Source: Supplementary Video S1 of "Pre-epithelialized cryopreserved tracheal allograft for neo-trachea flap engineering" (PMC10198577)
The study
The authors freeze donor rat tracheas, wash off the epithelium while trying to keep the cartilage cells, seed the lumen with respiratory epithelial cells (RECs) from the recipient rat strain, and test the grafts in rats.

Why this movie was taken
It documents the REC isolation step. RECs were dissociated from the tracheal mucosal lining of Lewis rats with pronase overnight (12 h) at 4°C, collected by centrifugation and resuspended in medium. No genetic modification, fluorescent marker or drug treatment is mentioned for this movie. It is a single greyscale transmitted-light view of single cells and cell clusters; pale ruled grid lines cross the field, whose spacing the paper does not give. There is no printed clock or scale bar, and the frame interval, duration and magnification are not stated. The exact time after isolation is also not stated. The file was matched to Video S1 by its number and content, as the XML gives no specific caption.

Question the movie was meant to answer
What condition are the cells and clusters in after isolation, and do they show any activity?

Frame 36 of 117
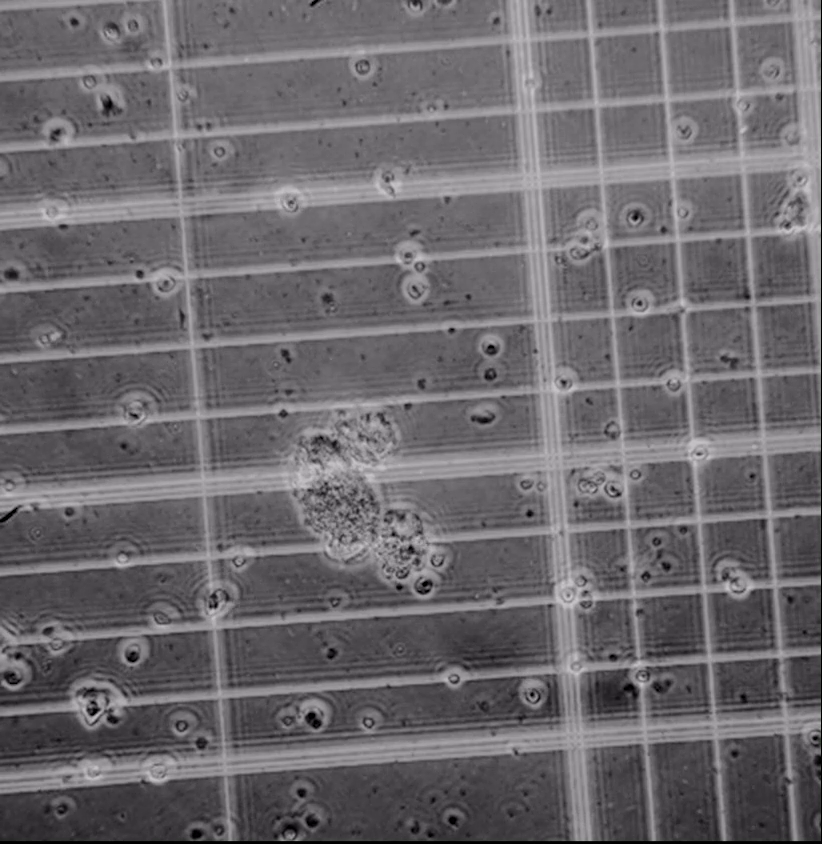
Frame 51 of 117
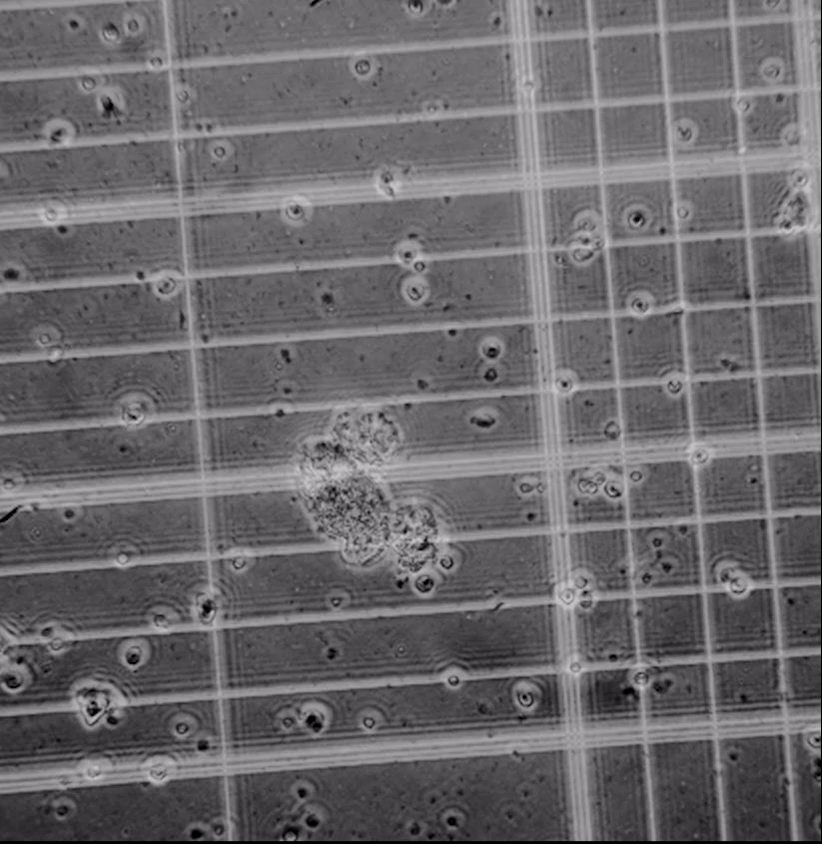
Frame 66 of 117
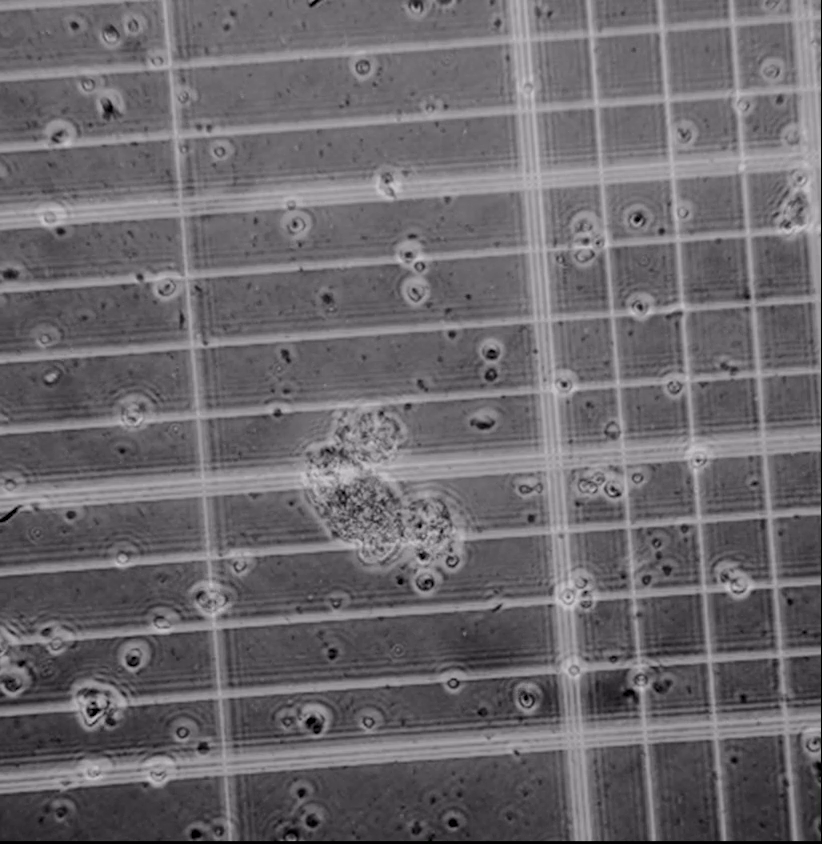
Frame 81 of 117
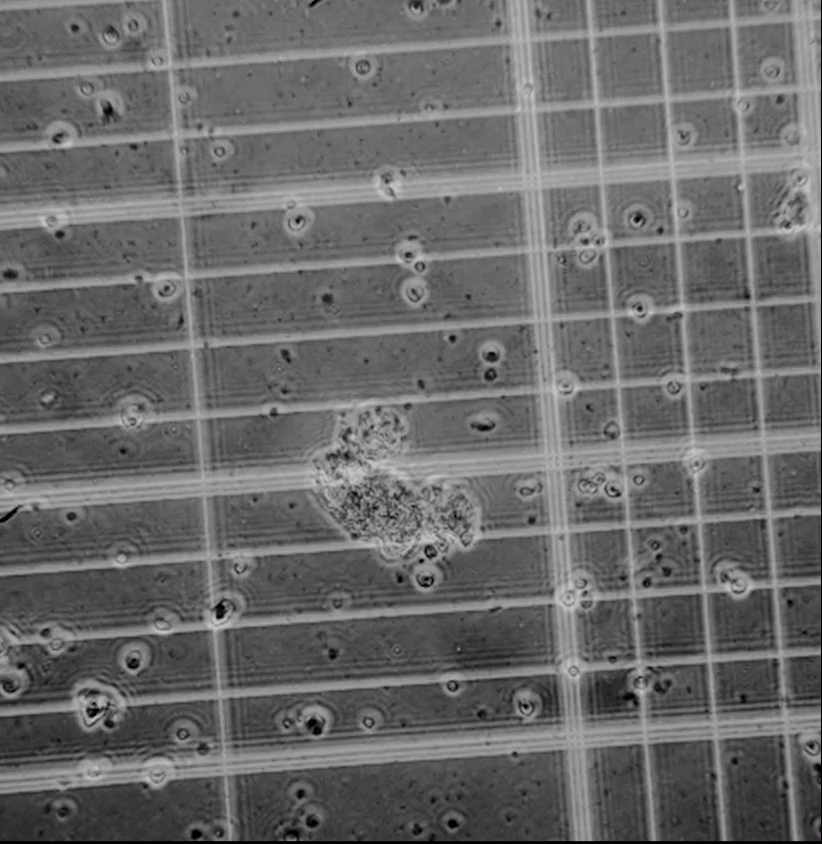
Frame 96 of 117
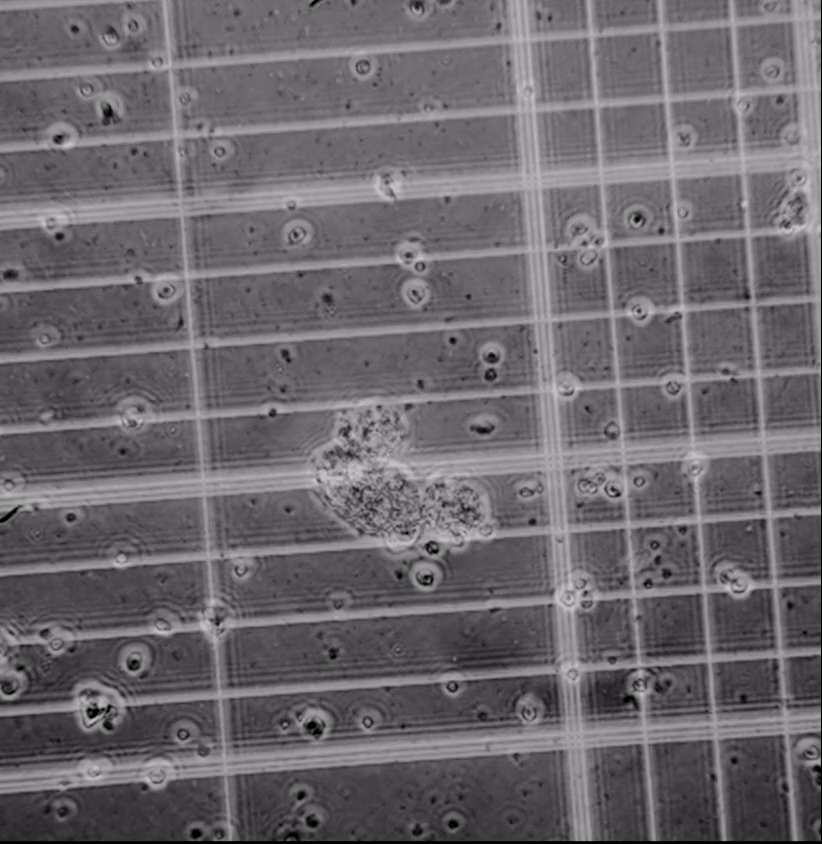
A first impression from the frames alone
Cells beside the lower lobe move back upstream after the lobe leaves them. Seen: the lobe pushes the large round cell slightly downstream until about frame 34. The cell then creeps back toward the cluster and ends near its starting position. The small dark cell uncovered around frame 66 and a speck beside the round cell move the same way. Over the same frames, other settled cells (left of the cluster, to its right and farther below) creep steadily downstream, and one dark body farther below stays fixed. The notes called the round cell stationary, so this is new. Inference: ciliary inflow toward the cluster may draw neighbours in, or elastic strands of mucus or DNA may pull them back. Weak, soft adhesion to the glass is a third option. A uniform chamber current would not reverse three bodies in one place only.

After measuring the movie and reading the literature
Loose cells drift back beside swinging ciliated clump
In one movie of freshly isolated rat airway cells, three small bodies lying right beside a swinging clump move back against the slow drift while none of 64 other tracked bodies does, but what moves them is untested.

A clump of freshly isolated rat airway cells sits in a counting chamber where most loose cells creep slowly downward. The first reader saw three bodies beside its lower lobe move back up. That is real: 3 of 3 move up, while 0 of 64 other tracked bodies rise by more than 0.3 px and 45 move down by more than 1 px. The grid is fixed to 0.14 px. The round cell goes 9.3 px down by frame 32 and 8.4 px up by frame 96; the speck goes 14.7 px up. The small dark cell, uncovered near frame 66, rises 13.6 px, but it emerges from the lobe and trails it, so it is not an independent witness. Drift and a chamber-wide reversal are excluded.

The cause is not settled, and the key test came out against the simplest version. If the lobe dragged these bodies along, their steps should match its steps. The overall correlation of 0.98 is only shared trend. In non-overlapping steps the round cell gives 0.37-0.51 with no significance, the speck is negative, and 5 of 45 far bodies match the lobe as well or better. Both bodies rise fastest in frames 33-44, before the lobe's fastest rise.

What remains is locality and rough timing. The return starts as the lobe begins to rise and ends when it has slowed, and the four nearest other bodies, 73-88 px away, all went downstream. The round cell turns 25-37 degrees clockwise, more than 10 of 10 control cells. The cell-speck distance is nearly constant, but that ranks only second of 24 near pairs, so a single linked unit is possible, not shown.

Fluid dragged by the lobe, a sticky link and ciliary inflow all stay open. For inflow, 5 of 8 tracks not on the round cell or speck run upstream in frames 34-75, all within 50 px of the lobe; the three beyond 70 px run down. Eight tracks are too few, and no close tracks exist after frame 75. Recoil from the glass may fit the round cell but not the speck, which passes its start by about 10 px.

The paper says cilia move the clusters in this video and goes no further; Figure 4, the graphical abstract and the supplement add no motion data. Entrainment near swimmers and mucus recoil are known. This is one event at one clump, with no second cell movie. Beads, DNase or a mucolytic, and a dynein inhibitor would decide.

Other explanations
1. Fluid dragged by the moving lobe (0.27). For: locality, start and stop times, sense of rotation. Against: poor step-to-step agreement.
2. Soft sticky link (0.30). For: small dots between speck and dark cell rise with them (a check picture); fast early return then slow approach, speck passing its start, can fit a relaxing link to the lobe. Against: no strand seen; distance constancy is not exceptional (2nd of 24 pairs).
3. Ciliary inflow (0.20). For: after removing tracks on the round cell and speck, 5 of 8 remaining wake tracks in frames 34-75 run upstream, and these are the 5 within 50 px of the lobe, while the 3 farther ones (71-110 px) run downstream. Against: very few, some may be halo or linked debris; no converging flow seen elsewhere: 0 of 16 on the right and 3 of 28 at left-below run upstream, and left tracers pass the cluster and go on downstream. After frame 75, 1 of 8 runs upstream, but none of these lay within 50 px, so that period does not test it.
4. Elastic recoil of adhesion to the glass (0.12). For: round cell ends 3.2 px from its start and rests; the fast early return fits. Against: speck ends about 10 px past its start; round cell turned 25-37 deg. Possible for the round cell alone.
5. Chamber reversal, drift or focus (0.02): grid fixed, 0 of 64 others reversed.
6. Tracking or halo artefact (0.02): three templates agree for the round cell and the motion is visible.
7. Other, including active crawling of the round cell (0.07): it stays round.

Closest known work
Nearest: PMC4992151 (opened): the alga Chlamydomonas entrains 1 um beads (mean 12.6 um) and its flow gives loop-like tracer paths. Same: passive bodies displaced and returned close to a flagellar swimmer. Differs: single alga, jumps of about 1.5 s, beads. Left as new: only the setting (loose cells beside a rat airway cluster), n = 1 cluster, cause untested.
PMC9060506 (opened): in CF pig airways microdisks recoil to near their start, attributed to elastic mucus strands and largely stopped by a reducing agent. Differs: whole airway, centimetres; here no strand or drug test.
PMC10198577 (source, passages and figures opened): same movie; states that cilia move clusters, nothing on neighbours.
PMC10811512 (opened): cilia-driven human airway spheroids with circular and linear paths; passages found do not track loose cells.
PMC12376695 (opened): a motile airway spheroid collects a filament and encases it during eversion; different process.
PMC12467051 (opened) and PMC5510807 (opened): searched words gave no matching passage.

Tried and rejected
Lockstep with the lobe: rejected as evidence. Cell and speck as one rigid unit: weakened, since one other pair is more rigid and another nearly equal. My earlier statement that upstream wake tracks mostly lie on the same bodies is corrected: 11 of 19 do, and 5 of the other 8 also run upstream. Texture segmentation of the cluster failed because grid lines merged with it; chained template tracking of the lobe and eye-set centres were used. Lobe tracking before frame 31 was poor (match down to 0.3) and fell to 0.5-0.7 after 103, so contact was judged by eye. The bodies at (297,210), (281,412), (526,696), (17,680) and the spinning body at (207,611) were lost by the tracker or left the field and are not counted; the last turns in place. A ring cell at the lobe's edge moved right and, from about frame 66, up; it is carried by the lobe and not counted.

